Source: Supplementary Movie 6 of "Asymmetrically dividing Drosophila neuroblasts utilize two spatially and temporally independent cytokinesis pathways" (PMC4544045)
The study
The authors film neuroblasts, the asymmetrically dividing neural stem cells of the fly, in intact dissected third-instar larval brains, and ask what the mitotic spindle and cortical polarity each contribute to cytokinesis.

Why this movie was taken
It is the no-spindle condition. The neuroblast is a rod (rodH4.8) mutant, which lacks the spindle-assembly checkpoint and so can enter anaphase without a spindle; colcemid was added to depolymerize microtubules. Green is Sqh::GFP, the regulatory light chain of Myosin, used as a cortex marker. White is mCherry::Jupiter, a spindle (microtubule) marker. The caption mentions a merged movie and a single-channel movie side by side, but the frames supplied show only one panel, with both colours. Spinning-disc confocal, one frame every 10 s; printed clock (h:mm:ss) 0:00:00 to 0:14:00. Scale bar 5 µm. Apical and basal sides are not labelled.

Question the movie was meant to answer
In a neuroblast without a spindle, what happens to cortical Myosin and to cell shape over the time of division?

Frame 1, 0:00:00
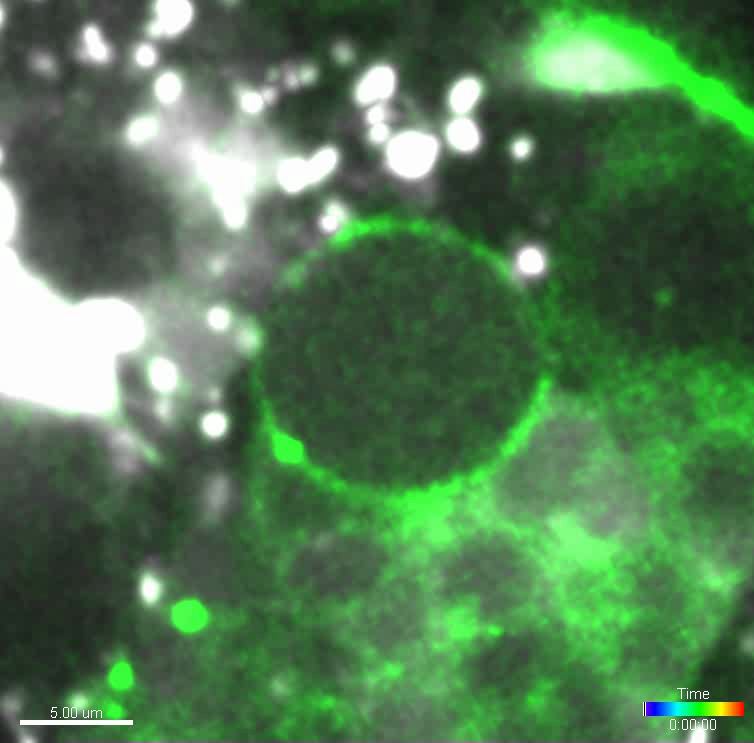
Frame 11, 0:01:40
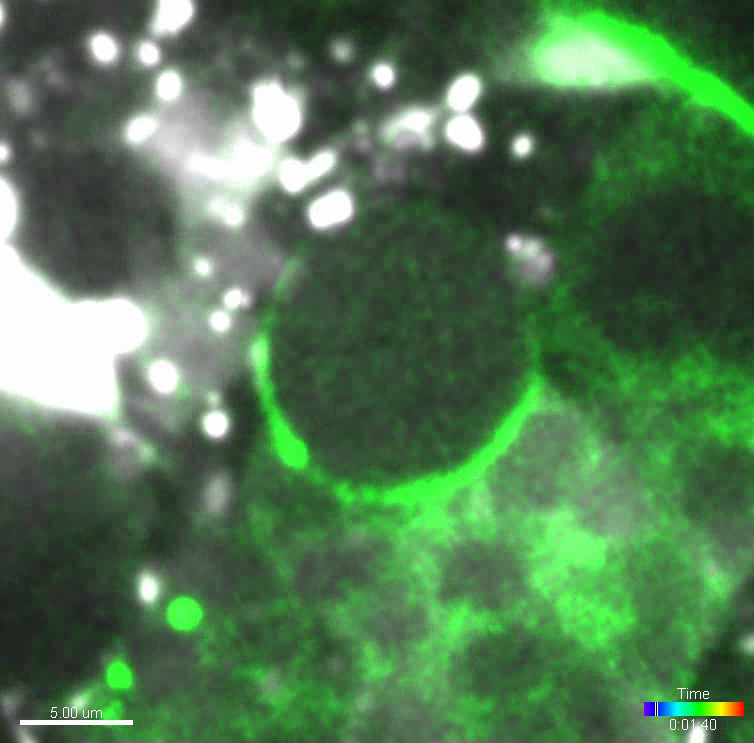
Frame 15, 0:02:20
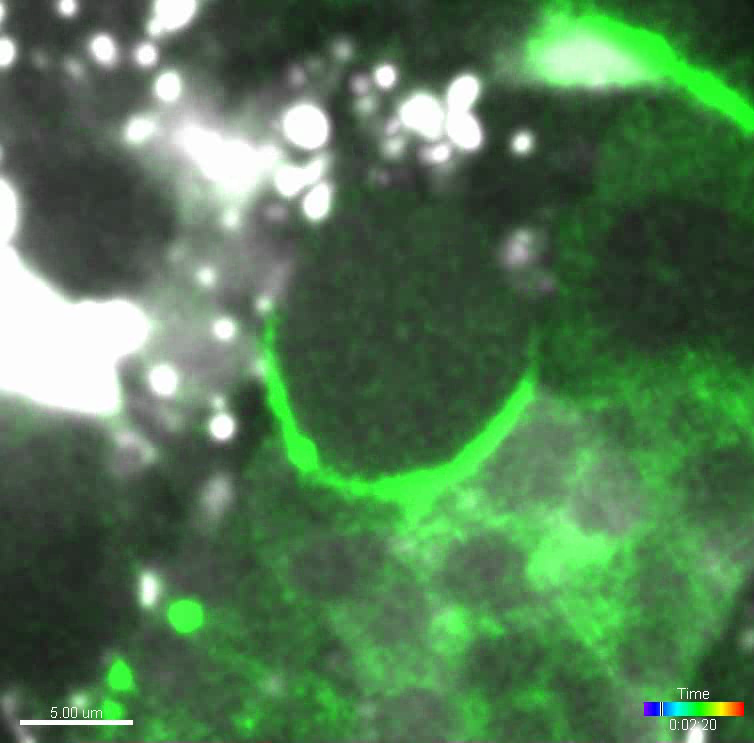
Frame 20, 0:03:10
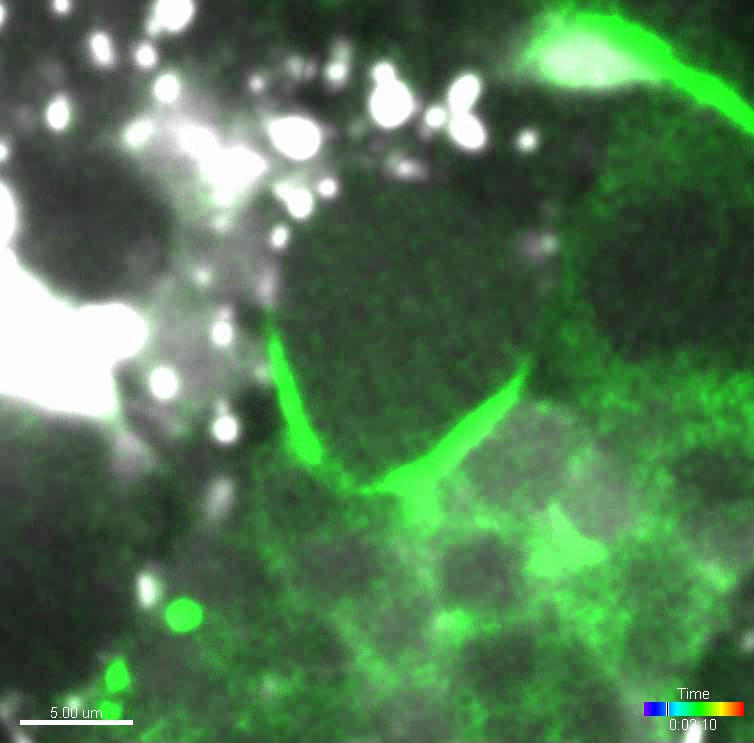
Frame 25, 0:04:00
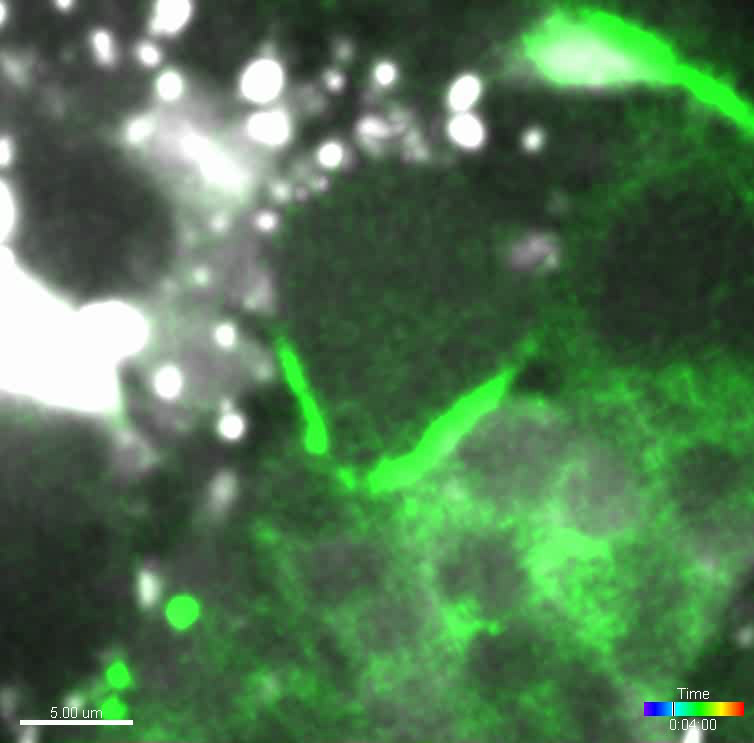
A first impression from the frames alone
Furrow hinge on one side forms right beside a pre-existing Myosin spot. Seen: a compact spot sits on the basal flank at 0:00:00, merges into an arm, and a spot at the same level hangs from the arm's inward tip on the bud side from about 0:05:30. On that side the neck therefore forms immediately apical to the spot. Without a spindle, an old cortical mark could help decide where the furrow folds. Inference: it may be a ring or midbody remnant that stiffens or biases the cortex, comparable to a bud-site scar. The alternative is that polarity places the furrow there and the spot is carried to it by flow.

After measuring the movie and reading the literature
Old division scar beside a spindle-less furrow
In one fly neural stem cell dividing without a spindle, a bright Myosin dot, probably left from the previous division, stays on the basal side about 1-2 µm from where the cell begins to pinch, but whether the dot helps choose that place was not tested and cannot be told from one cell.

What could not be tested comes first. There is one rod + colcemid movie, no ablation and no midbody marker in this cell. Whether the spot helps place the furrow is undecided.

Seen. A compact Myosin spot sits on the lower-left cortex from first frame to last. A size-selective tracker follows it through all 85 frames, at most 0.25 µm per step, and it appears in the paper's separately scaled grey panels. In metaphase it lies on the cell outline, 48-50 degrees from the image bottom. Its angle stays nearly fixed until frame 27, then it moves inward with the wall. The left hinge forms 0.9 to 2.1 µm apical to it at frames 25-40. The first reader's description is right; delivery of the spot to the furrow by flow is not supported.

Identity, inferred. The paper states that Myosin marks the midbody for many divisions in wild-type neuroblasts. In the wild-type Myosin movie a basal spot is present at the start, fades, reappears at anaphase and enters the bud; continuity there is inferred. In the wild-type Pav::GFP movie a spot enters the bud. A later study found the previous midbody inherited by the next daughter in 34 of 51 cycles.

Cause. Against a role in placing the furrow: in the one wild-type cell measured the furrow lies 2.4-3.4 µm from the spot; the opposite wall of this cell folds at a similar level with no spot in the plane; spindle loss by itself moves the furrow basally with wide scatter; and two other movies furrow where no spot is evident. For a role: the left arm ends at the spot for about two minutes, and the neck lies 24 degrees left of image-down while the earlier Myosin arc was centred 6-12 degrees left, so it is displaced toward the spot. A neighbour pressing on the right wall, visible in a check, could do the same. Wild type is a weak control, since its spindle may override a weak mark.

Conclusion. A real, unlabelled detail of a published cell. Shared basal geometry is the likelier account (about 0.75), but in the spot-bearing cells measured, close pairing stands at 1 of 2, one per condition. Remnants as division landmarks are known in other systems; in neuroblasts the midbody was judged unlikely to be a directly read orientation landmark. New is only the closeness, in one cell. The deciding test is furrow-to-remnant distance in many rod + colcemid cells, including those that internalized the remnant, and remnant ablation. Figure 3 of the paper, cited for the same treatment, was not opened.

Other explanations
1) The remnant stiffens or tethers the cortex and helps set the fold on its side when no spindle is present. For: arm ends at the spot (frames 16-29), hinge just apical to it, sharp left kink, neck shifted toward the spot (1 of 1 cell). Against: spot-free right wall folds too; a pressing neighbour can explain the shift; wild type 0 of 1 close. Not tested. About 0.15.
2) Flow carries the spot to a polarity-set furrow. Against: angle constant within about 3 degrees through frame 27. Passive inward movement with the wall is seen. About 0.05 as sole cause.
3) (On identity) the spot belongs to an abutting daughter or is an unrelated Myosin aggregate. It lies on the outline and moves with the wall; which side of the interface it is on is unresolved. About 0.12.
4) Saturation artefact or two different spots. Rejected: continuous track, separately scaled panel. Below 0.03.

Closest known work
Nearest: PMC6138640 (opened by passages): larval neuroblasts; the previous midbody stays at the last-born GMC interface and passes to the next GMC (34/51 cycles) or is internalized (17/51); internalization does not alter division orientation, so it is unlikely to be a directly read landmark, though Septin depletion disturbs orientation. Same: cell type, remnant and its fate. Differs: orientation, not furrow position in a spindle-less cell.
PMC7760350 (opened by passages): ascidian egg; polar-body-1 midbody remnant with an actin cap prefigures the second outpocketing; authors compare it with the yeast bud scar. Same: an old cytokinesis remnant marks the next site. Differs: organism, meiosis, spindle present.
PMC5680339 (opened by passages): rod + colcemid neuroblasts delay basal Myosin clearing; no remnant described in the passages read.
PMC10238489 (abstract opening only): Pbl isoforms control neuroblast furrow position.
Left as new: only the closeness of a remnant to a spindle-less furrow, in one cell.

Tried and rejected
First tracker wandered on saturated plateaus and its reference drifted; replaced by a grey-opening tracker checked by overlay. A check gave no output and is not used. Arc midpoint as axis depends on threshold before frame 13 (for example 9 versus 39 degrees at frame 1), because neighbouring bright tissue biases it; only frames 15-23 are used. Hinge detector unreliable from frame 43 (left) and at frames 25-28 (right). Wild-type furrow centroids come from saturated blobs and a hand-placed start, so distances are good to a few tenths of a µm (estimate). Spot intensity is saturated in the merge, so its growth was not measured. Transport by flow as sole cause was tested and not supported. Causal role of the spot: not testable here.

